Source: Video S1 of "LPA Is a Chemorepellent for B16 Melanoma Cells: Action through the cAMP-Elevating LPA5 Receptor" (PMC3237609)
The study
The authors add LPA, a lipid mediator found in serum that acts on G protein-coupled receptors, to cultured B16F10 mouse melanoma cells. They test its effect on cell migration and which receptors and intracellular signals are involved.

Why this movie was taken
It is part of the study of the membrane lipid PIP3, a second messenger in directed migration. A B16F10 cell expresses PH(GRP1)-GFP (green), a PIP3-binding domain fused to GFP: it sits at the plasma membrane where PIP3 is present and in the cytosol when not bound. Cells on glass coverslips were serum-starved overnight and filmed live by confocal microscopy (63x objective), one green channel, single panel. Agonist was added during imaging; the late frames carry the label "LPA 5 uM" (the paper's text and figures mostly use 1 µM). The printed clock runs from 0.0 to 16.9 min over 407 frames, on average about 2.5 s apart. The exact time of addition and the scale are not given.

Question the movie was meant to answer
Does the distribution of the PIP3 reporter within the cell change after LPA is added, and if so how and when?

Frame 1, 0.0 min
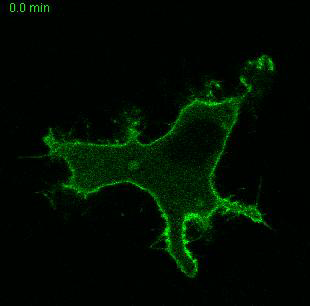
The system is a migratory mouse melanoma cell and the lipid signal it uses at its surface. PI 3-kinases phosphorylate PIP2 in the inner leaflet of the plasma membrane to make PIP3, and phosphatases such as PTEN and SHIP remove it. PIP3 recruits PH-domain proteins that, in many cells, help drive Rac activation and actin-based protrusion. PH(GRP1)-GFP reads this balance, moving between membrane and cytosol as PIP3 rises or falls. LPA receptors couple to several G proteins and could push it either way, by activating PI 3-kinase or by opposing it, so the experiment asks which happens and where.

Before any visible agonist label, and despite overnight starvation, the cell already holds PIP3: the reporter traces a nearly continuous rim around the body and its arms, above a dimmer cytosolic pool. The large, darker oval is probably the nucleus, where little reporter enters. The cell is spread and multipolar, with several arms, ruffle-like patches and thin filopodia or retraction fibres, so no single front dominates. Signal is stronger in ruffles and thin arms, but folded, closely packed membrane would also brighten there, so locally higher PIP3 is not certain. The basal PIP3 probably reflects constitutive PI 3-kinase activity, leaving room for a rise or a fall.

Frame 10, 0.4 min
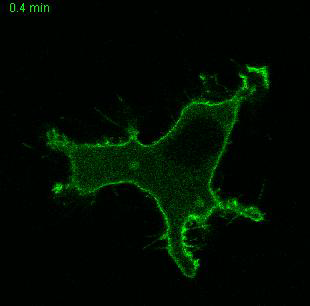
The starved cell keeps its PIP3 pool steady while its edges ruffle, so protrusion is already active with no agonist label yet showing. PH(GRP1)-GFP still outlines the body above an unchanged cytosolic pool, which suggests that PI 3-kinase and phosphatase activity stay roughly balanced over these 25 seconds.

The remodelling is local. At the tip beyond the nucleus, the membrane first forms a loose ring, then gathers within about 15 seconds into sharp, bright folds and shifts slightly back toward the body, where a thin neck now joins it. Actin turnover probably drives this folding and drawing back. The reporter brightens there, but stacked membrane or a ruffle tilting into the confocal plane could do the same without new PIP3. The small lobes at the opposite end also reshape, and fine filopodia or retraction fibres show more clearly beside the lower arm.

The main body outline barely moves, so this ruffling produces no net migration so far. A later LPA effect must stand out against this restless baseline.

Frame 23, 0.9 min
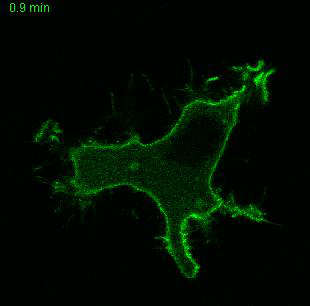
The cell keeps cycling its peripheral ruffles while its overall PIP3 balance holds: PH(GRP1)-GFP still outlines the body above a similar cytosolic pool, and no agonist label shows yet. At the tip beyond the nucleus, the membrane loop crumples into a compact cluster of folds over about 15 seconds, then opens into several separate, outward-splaying strips. The earlier drawing back was therefore one phase of a ruffle cycle, not a lasting retraction.

At the opposite end, one lobe becomes a patch separated from the body in this optical section. It is probably still attached above or below the plane, as are the thin filopodia or retraction fibres that appear beside the body without visible bases. The side arm narrows from a looped shape to a ragged strand ending in a fine fibre.

Local actin assembly and membrane folding, perhaps sustained by basal PIP3, could drive this turnover. The body stays put, so the protrusions appear to compete without any of them becoming a stable front.

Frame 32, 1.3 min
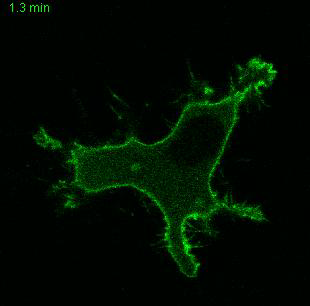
The cell rebuilds its most active ruffle without shifting its overall PIP3 balance: PH(GRP1)-GFP keeps a similar rim-to-cytosol contrast, and no agonist label shows yet. At the tip beyond the nucleus, the splayed strips first draw together into a star-like cluster, then over about 15 seconds spread into a rounded lobe with a bright, ragged margin. A visible neck now joins it to the body, which shows that the apparent gap was a matter of optical section. The loop form has therefore come back after collapsing, as expected if actin assembly and folding alternate at a persistent protrusion site.

At the opposite end, the upper patch condenses into a strand reaching almost to the body's corner, which supports continuity outside the plane. Fine filopodia or retraction fibres become clearer in the notch beside the lower arm.

A small reporter-rich spot stays nearly still inside the cytoplasm. It may be an internal membrane compartment or a fold of the surface, so it is not firm evidence of endosomal PIP3.

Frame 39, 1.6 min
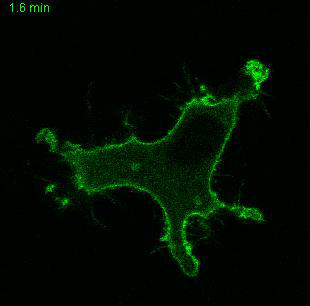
The cell folds its membrane at a second site while the older ruffle at the tip compacts again, and its rim gains some contrast with no agonist label showing. The cytosolic PH(GRP1)-GFP dims by about a tenth while the rim holds or brightens slightly, so the smooth edges rise from roughly 2.4 to nearly 3 times the cytosolic level over about 15 seconds. Basal PIP3 may therefore drift upward rather than stay fixed, although a slight change in focal plane could do the same.

Beside the nucleus, the edge stays smooth for the first several seconds. Folds then appear between it and the nearby isolated patch, and by the end they enclose a small dark gap. The patch was therefore probably the top of a sheet attached out of plane. Local actin assembly could raise such folds, and the gap might be a forming macropinocytic cup, but no closure is visible.

The tip lobe collapses into a dense knot on a fainter neck, repeating its cycle. Crowded membrane could explain its brightness without extra PIP3.

At the opposite end, the body's upper corner pushes out late and nearly meets the curling strand, while the lower lobe broke early into two compact patches in this section. Activity shifts between sites, yet the cell body still does not advance.

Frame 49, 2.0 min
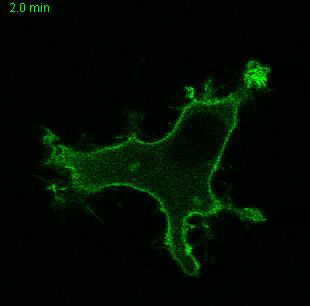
The cell dismantles the folds beside the nucleus and raises new ones at neighbouring sites, while PH(GRP1)-GFP keeps the same rim-to-cytosol contrast, so basal PIP3 still appears balanced with no agonist label showing. The dark gap persists for several seconds, then flattens and disappears against the edge. No vesicle appears in the adjacent cytoplasm, so the macropinocytic cup idea is weakened, though internalisation out of plane remains possible. Meanwhile a second projection emerges at the nearby shoulder and curls into a small loop, probably as local actin assembly shifts along the edge.

At the opposite end, the upper corner keeps extending, meets the strand and forms a small ring, then a broader ragged lobe. This supports their being parts of one ruffling sheet. The lower patches loosen into fine strands.

The tip ruffle stays dense but its margin becomes jagged, perhaps the start of another opening phase. The cell body still does not move.

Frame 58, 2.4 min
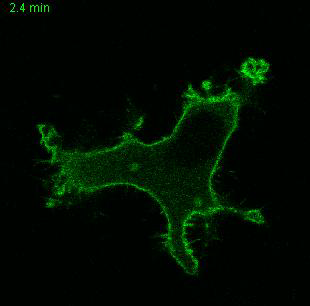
The cell reopens its tip ruffle while the nuclear-side edge raises more folds, and PH(GRP1)-GFP keeps a similar rim-to-cytosol contrast, so basal PIP3 still looks balanced with no agonist label showing. The dense tip knot first turns star-shaped, then over about 10 to 15 seconds opens into a reporter-lined ring with two dark gaps. This bears out the expected opening phase. The gaps could be cup-like folds cut across, but no uptake is visible. The neck dims as the sheet probably leaves the focal plane.

Along the edge beside the nucleus, the curled loop broadens into a triangular fold, its neighbour tapers to a compact spot detached in this section, and a third projection rises near the neck. Local actin assembly probably drives each one.

At the opposite end, the upper sheet lengthens into an open loop, while short filopodia or retraction fibres sharpen along the lower arm. The cell body stays in place.

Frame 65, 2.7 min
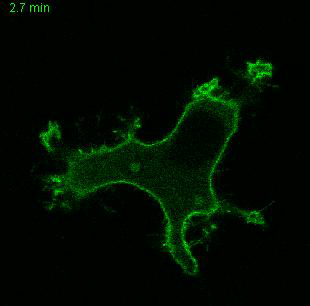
The cell consolidates the scattered folds beside the nucleus into one larger ruffle, while its basal PIP3 balance shows no clear shift: PH(GRP1)-GFP keeps a similar rim-to-cytosol contrast and no agonist label shows. Over about 15 seconds the compact spot lengthens into a slanting sheet and merges with the triangular fold and the edge. This supports the earlier reading that the spot was part of a sheet attached out of plane. The projection near the neck thins into fine strands. Local actin assembly is probably concentrating at one site as its neighbour subsides.

The tip ruffle's two gaps narrow, then its margin turns angular and reopens as an irregular frame. No uptake is visible.

At the opposite end, the upper loop loses its visible link as the body's corner draws back slightly. Late in the interval, short spikes line that arm's upper edge, and the fold midway along it splits into finger-like strands, perhaps actin bundles or torn-looking sections of a ruffle. The cell still gains no ground.

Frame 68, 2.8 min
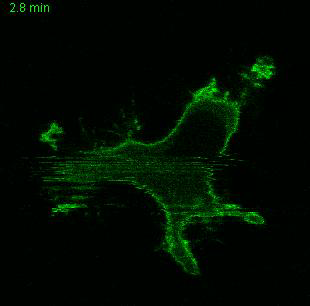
The cell is probably being jolted, and its biology has not visibly shifted. The agonist may be entering the dish at this moment, but no label confirms that, and a simple bump would look the same. Because the confocal scans line by line, movement partway through the scan smears the end opposite the nucleus into streaks and makes the rim below it jagged, so these shapes are not new protrusions.

The parts scanned before the jolt show PH(GRP1)-GFP still at the rim around the nucleus and in the ruffles, so basal PIP3 persists up to this point. The tip ruffle closes its frame into a compact cluster with a fainter rounded lobe, continuing its cycle.

After the jolt, the side arm appears as a broad outlined process joined to the body, and the lower arm's rim looks thicker. A focus shift probably explains both better than growth within about 2.5 seconds. Any PIP3 response must be judged once the cell is steady again, allowing for a changed optical section.

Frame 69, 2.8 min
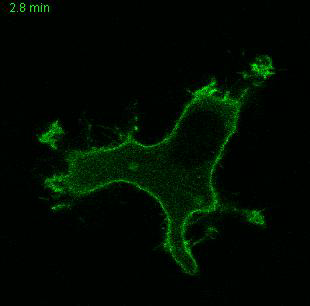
The cell is steady again and its PIP3 pool has come through the jolt intact: PH(GRP1)-GFP traces a sharp, continuous rim around the body and arms, above a cytosolic pool that looks no brighter. The end opposite the nucleus regains its blunt outline and separate ruffle patches. The side arm returns to a thin strand with a ruffled tip, and the lower arm's rim thins, all within about one frame. This supports a brief shift in position or focus rather than growth or new PIP3.

If agonist did enter, receptors have had only a few seconds, and mixing in the dish may not be complete, so the lack of change does not argue against an LPA effect. The tip and nuclear-side ruffles keep nearly the same form, so the disturbance neither collapsed them nor set off new ones. The rounded reporter spot in the cytoplasm is visible again, still of uncertain identity. This frame offers a fresh baseline for any later loss or gain of membrane PIP3.

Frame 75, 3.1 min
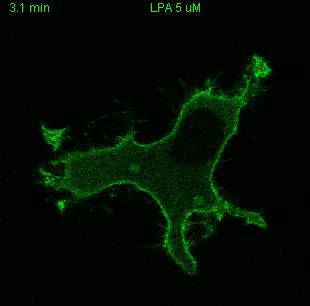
LPA is now marked as present, and PIP3 is probably already starting to leave the cell surface, only about 5 seconds after the label appeared. PH(GRP1)-GFP still traces the rim around the body and arms, but the cytosol has brightened by about a seventh since the jolt, well beyond frame-to-frame noise, and the smooth edges have slipped from about 2.8 to 2.4 times the cytosolic level. A ratio that low also occurred in the first minutes, so slow drift is not excluded. The label follows the jolt by roughly 10 seconds, which makes agonist addition a likelier cause of that disturbance and gives the receptors perhaps 15 seconds or more to signal.

The ruffle beside the nucleus shrinks from a large slanting sheet to small spikes, beginning before the label. Meanwhile fine filopodia or retraction fibres appear around the body, and the side arm fills in and joins it. A focal plane now nearer the glass could explain all three, though real ruffle subsidence is possible.

At the blunt end, the middle lobe breaks into strands, then re-forms as a pointed sheet joined to the body, while the upper patch becomes triangular. Ruffling therefore continues, and the body has not moved.

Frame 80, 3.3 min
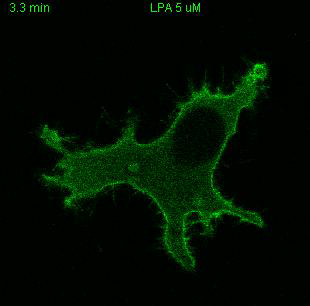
PIP3 is falling fast at the cell surface, and about 20 seconds after the LPA label appeared most of the early drop seems to have happened. PH(GRP1)-GFP shifts from membrane to cytosol: the cytoplasm is now about a third brighter than before the jolt, and the smooth body edges have fallen to a little under twice the cytosolic level, from nearly three times. The slight cytosolic brightening of the previous interval was therefore probably the start of this shift. LPA receptors may be damping PI 3-kinase or raising phosphatase activity, but the movie cannot say which. A focal shift could contribute, yet the rim loses contrast on several sides at once and the nuclear interior stays dark, so its outline now stands out as an oval.

The ruffles shrink too. The tip sheet compacts into a small ring as its neck thickens and fills with reporter, and the blunt-end patches narrow and join the body. Fine filopodia or retraction fibres project beside the nucleus. Reduced Rac-driven protrusion might explain this, though the tip has compacted before without LPA. The body stays put.

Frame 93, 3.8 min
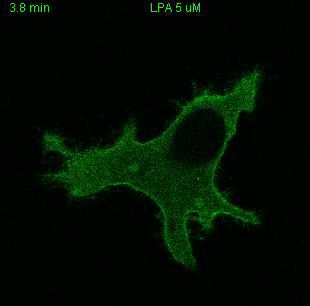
The cell's rapid loss of surface PIP3 levels off along its smooth body edges, and by about 50 seconds after the LPA label its arms are also losing their ruffles. Those edges reach about 1.8 times the cytosolic level by 3.4 min, some 25 seconds after the label, then hold. The blunt arm, lower arm and tip fill almost evenly with PH(GRP1)-GFP and their rims go on weakening, as expected if the probe is released into the cytosol, though thinning margins would also lower contrast there. A thin rim persists along the concave edges, including beside the nucleus, so some PIP3 probably remains. Those still-sharp edges, and a nuclear interior that has not brightened, make defocus alone a weak explanation.

The tip ring collapses within the first 10 to 15 seconds and becomes a smooth wedge that does not reopen, unlike in earlier cycles, and the tip begins to draw toward the nucleus. At the blunt end, the lobes draw back and round off from about 3.4 min, leaving fine fibres, probably retraction fibres. Falling PIP3 may weaken Rac-driven actin assembly, but LPA also activates RhoA contractility in many cells, which could pull the margins in independently. The cell body stays put.

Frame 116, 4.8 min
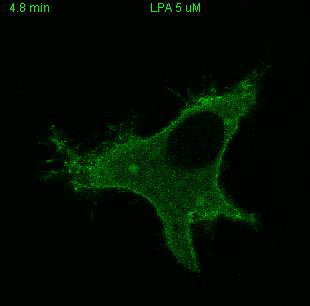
The cell keeps its surface PIP3 low and goes on pulling in its margins, almost two minutes after the LPA label appeared. PH(GRP1)-GFP still fills the cytosol, with only a thin rim along the smooth concave edges, slightly weaker than before, so the fall is holding with no sign of recovery so far.

Cytoplasm draws back further from the blunt end, most clearly between about 3.9 and 4.3 min and more slowly afterwards. It leaves a margin that grows speckled, with thin fibres, while the upper lobe thins to a beaded strand. The bump on that arm's upper edge subsides into a ragged fringe, and the tip wedge shortens a little and becomes spiky. The fibres are probably retraction fibres still anchored to the glass; the speckles could be membrane folds or adhesion remnants rather than new PIP3. RhoA-driven contraction and weaker Rac-driven protrusion could both contribute, though a thinning arm leaving the focal plane would look similar.

The notch beside the lower arm fills in, yet the arms keep their overall layout, so this is marginal retraction rather than migration.

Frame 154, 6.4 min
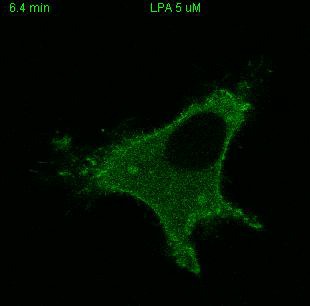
The cell is contracting from both ends while its surface PIP3 stays low, more than three minutes after the LPA label appeared. PH(GRP1)-GFP still fills the cytosol evenly against a thin rim along the concave edges, with no sustained recovery. The drop therefore looks lasting rather than a brief dip.

Cytoplasm withdraws steadily from the blunt end, which narrows to a point and leaves a separate patch, bright specks and faint fibres. Over the same period the tip wedge shrinks toward the nucleus into a blunt cap, leaving a similar faint trail. These remnants are probably retraction fibres and membrane still stuck to the glass, some connected out of plane, so their brightness is weak evidence for PIP3. The fringe along the blunt arm's upper edge smooths out, while the lower arm's tip stays anchored.

Retraction at opposite ends around a stationary nucleus suggests general contraction, perhaps RhoA-driven, with too little protrusion to replace lost edge. It is no longer merely marginal, but still not migration.

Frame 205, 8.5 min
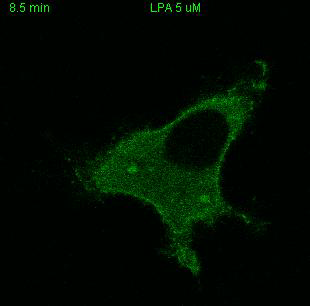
The cell has stopped contracting and is ruffling again at one end, although its surface PIP3 stays low more than five minutes after the LPA label appeared. PH(GRP1)-GFP still fills the cytosol, with a weak rim along the concave edges, so there is no general recovery.

Beyond the nucleus, the tip first smooths. A membrane patch then appears well ahead of it at about 7.4 min, brightens by 7.8, fades, and re-forms as a curved strand with a small fold. Faint specks lead back to the tip, which broadens slightly. This membrane is therefore probably an active thin sheet, partly outside the optical section, rather than only the leftover trail I proposed earlier. Local PIP3 may be returning there, but folded membrane could look the same. Some actin assembly can evidently proceed while overall PIP3 is low.

At the blunt end, the remnants fade while the body's edge holds. The side arm thins to a strand and the lower arm narrows, by retraction or by leaving focus.

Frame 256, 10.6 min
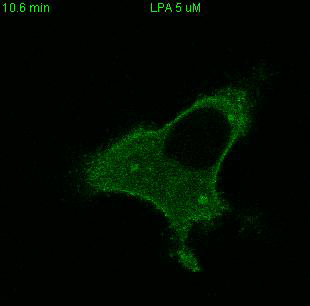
The cell keeps its surface PIP3 low more than seven minutes after the LPA label appeared, so the reversal of its basal state looks sustained. PH(GRP1)-GFP still fills the cytosol, and only a weak rim persists along the concave edges. The bright strip beside the nucleus is partly just thin cytoplasm.

Beyond the nucleus, the outlying sheet breaks into specks, nearly fades by 9.6 min, re-forms as a compact fold by 10.2, then fades again. This repetition supports intermittent ruffling, but the tip gains no lasting ground and ends blunt. Residual or local PIP3, or PIP3-independent actin assembly, could sustain it.

The lower arm's neck thins gradually, leaving a swollen, still-anchored end, while the side arm breaks into fading specks. Retraction probably continues in these arms, although the late blurring of fine fibres suggests some focal drift.

A third reporter-rich spot beside the nucleus, faintly visible there on and off since about 4.6 min, sharpens by 9.9 min and persists. It may be a vesicle or a membrane fold moving into the plane rather than a newly formed structure.

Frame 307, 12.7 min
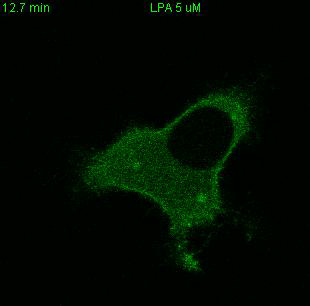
The cell still shows no recovery of surface PIP3 more than nine minutes after the LPA label appeared, and it keeps losing its thin arms. PH(GRP1)-GFP fills the cytosol, with only a weak rim along the concave edges, so PI 3-kinase and phosphatase activity seem to have settled at a new, lower PIP3 balance.

The lower arm's neck thins throughout and ends as scattered specks leading to a smaller, ragged but still-anchored tip. The body's corner toward the side arm smooths as that arm dwindles to faint fibres. Continuing contraction against sticky adhesions probably explains both. The nucleus looks rounder and more sharply outlined, which could reflect cell rounding or a slightly higher optical section; the latter would also dim the arms.

Small protrusions still come and go: the blunt end briefly sharpens at about 11.3 min, and membrane beyond the nucleus reappears at 11.7, then fades. Neither gains lasting ground, so residual actin assembly yields no migration.

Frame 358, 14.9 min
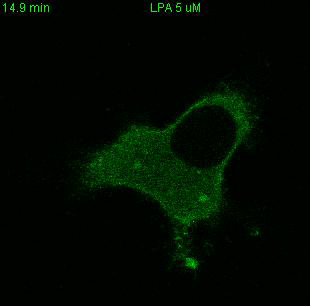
The cell keeps its surface PIP3 low nearly 12 minutes after the LPA label appeared, and the lower arm is now reduced to little more than a tether. PH(GRP1)-GFP still fills the cytosol, with only a weak rim along the concave edges, so the new balance holds.

The body's ragged lower corner becomes a smooth, rounded margin by about 13.8 min, as the arm dwindles to a line of specks ending in a compact, still-anchored tip. Tension in the cortex, perhaps RhoA-driven, probably rounds the margin while adhesions hold the remnant. The bright tip is more likely bunched membrane than new PIP3.

A thin reporter line also appears along that margin at 13.8 to 14.2 min, then weakens. Slight PIP3 return is possible, but an edge standing more upright would look similar, and other edges do not follow.

The blunt end and nucleus stay put. The third spot, beside the nucleus, loses definition, perhaps by leaving the plane.

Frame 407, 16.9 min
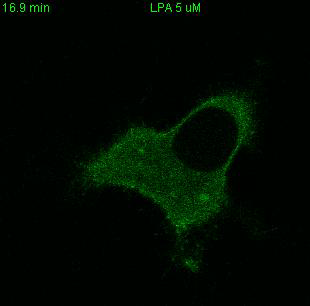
The cell ends the movie with its surface PIP3 still low, nearly 14 minutes after the LPA label appeared. PH(GRP1)-GFP remains mostly cytosolic, with only a weak, patchy rim along the concave edges. The line noted along the lower margin does not strengthen or spread, so it was probably not the start of a recovery. Bleaching alone would dim rim and cytosol together, so it explains this redistribution poorly, but one cell cannot show whether less PIP3 is made or more is broken down.

By 15.9 min the body's rounded lower corner draws out into a short point toward the anchored remnant and stays pointed. Cortical rounding was therefore not one-way: the tether may still pull on the body, or a little cytoplasm re-enters it. The remnant loosens and dims, and the side arm's last speck fades into haze, probably as adhesions weaken or membrane leaves the plane. With the nucleus in place and no new front, the cell has retracted without migrating.

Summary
The starved melanoma cell holds PIP3 at its surface, probably because constitutive PI 3-kinase activity outpaces breakdown by phosphatases. PH(GRP1)-GFP traces the rim around body and arms (0.0 min), at about 2.4 to 3.1 times the cytosolic level before LPA, highest from 1.6 min on. Meanwhile the ruffles repeatedly fold, collapse and reopen without moving the body. A jolt at 2.8 min, probably LPA addition, leaves the rim intact. The LPA label appears at 3.0 min. The probe is already moving from membrane to cytosol at 3.1 min, and by 3.4 min the smooth edges have dropped to about 1.8 times the cytosol. By 3.8 min the blunt arm and tip are almost evenly filled. The ruffles shrink over the same period. The tip starts to draw in by about 3.3 min and the blunt end by 3.4; both withdraw until about 6.4 min, leaving remnants and probable retraction fibres on the glass. Weak ruffling returns beyond the nucleus from 7.4 min but gains no ground. The thin arms keep dwindling, and surface PIP3 stays low to 16.9 min. RhoA-driven contraction and weaker Rac-driven protrusion could both explain the retraction, but neither was measured.

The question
Yes: after LPA, the reporter leaves the plasma membrane and spreads through the cytosol, so surface PIP3 probably falls. On smooth edges the rim falls from about 2.8 times the cytosol after the jolt to 1.8 within about 25 seconds of the label. It then slides to about 1.5 by 7 min and stays at 1.4 to 1.6 to the end. No new PIP3-rich front forms. The movie answers whether and how clearly for this cell, and when to within about 15 seconds, because the exact addition time is unknown. It cannot prove that LPA is the cause without a vehicle control, or separate less synthesis from faster breakdown. The cytosol brightens by about 40% while the nuclear interior does not, so defocus explains the redistribution poorly; bleaching would dim rim and cytosol together, as both do after about 9 min. In other cells the wild-type GRP1 PH domain also depends partly on active Arf6 for membrane binding (PMC12293965), so a change in Arf6 could contribute.

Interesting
First, PIP3 starts falling only shortly before the ends draw in: the shift shows about 5 seconds after the label, the tip and blunt end begin to retract 10 to 15 seconds later, and most withdrawal takes a further two to three minutes. PIP3 loss might permit retraction, or both may follow LPA independently. I am fairly confident of the order, less so of the gap, and unsure of the cause. Adding a PI 3-kinase inhibitor without LPA, and LPA with a ROCK inhibitor, would separate them.

Second, ruffling resumes intermittently beyond the nucleus from 7.4 min despite low overall PIP3. Actin assembly may need little PIP3, or PIP3 may persist locally. I am moderately sure it is active membrane. Imaging an actin reporter, PH(GRP1)-GFP and a general membrane marker together in three dimensions would distinguish these.

Third, two rounded reporter-rich spots lie in the cytoplasm from the start, and they brighten with the cytosol as the rim fades, staying near twice its level at 6.4 min. They therefore do not share the surface's fall; they could be probe that accumulates from the cytosol, aggregates, or an internal PIP3 pool that LPA does not lower. Their identity is uncertain. A non-binding PH mutant, endosome markers and PI 3-kinase inhibition would test this.

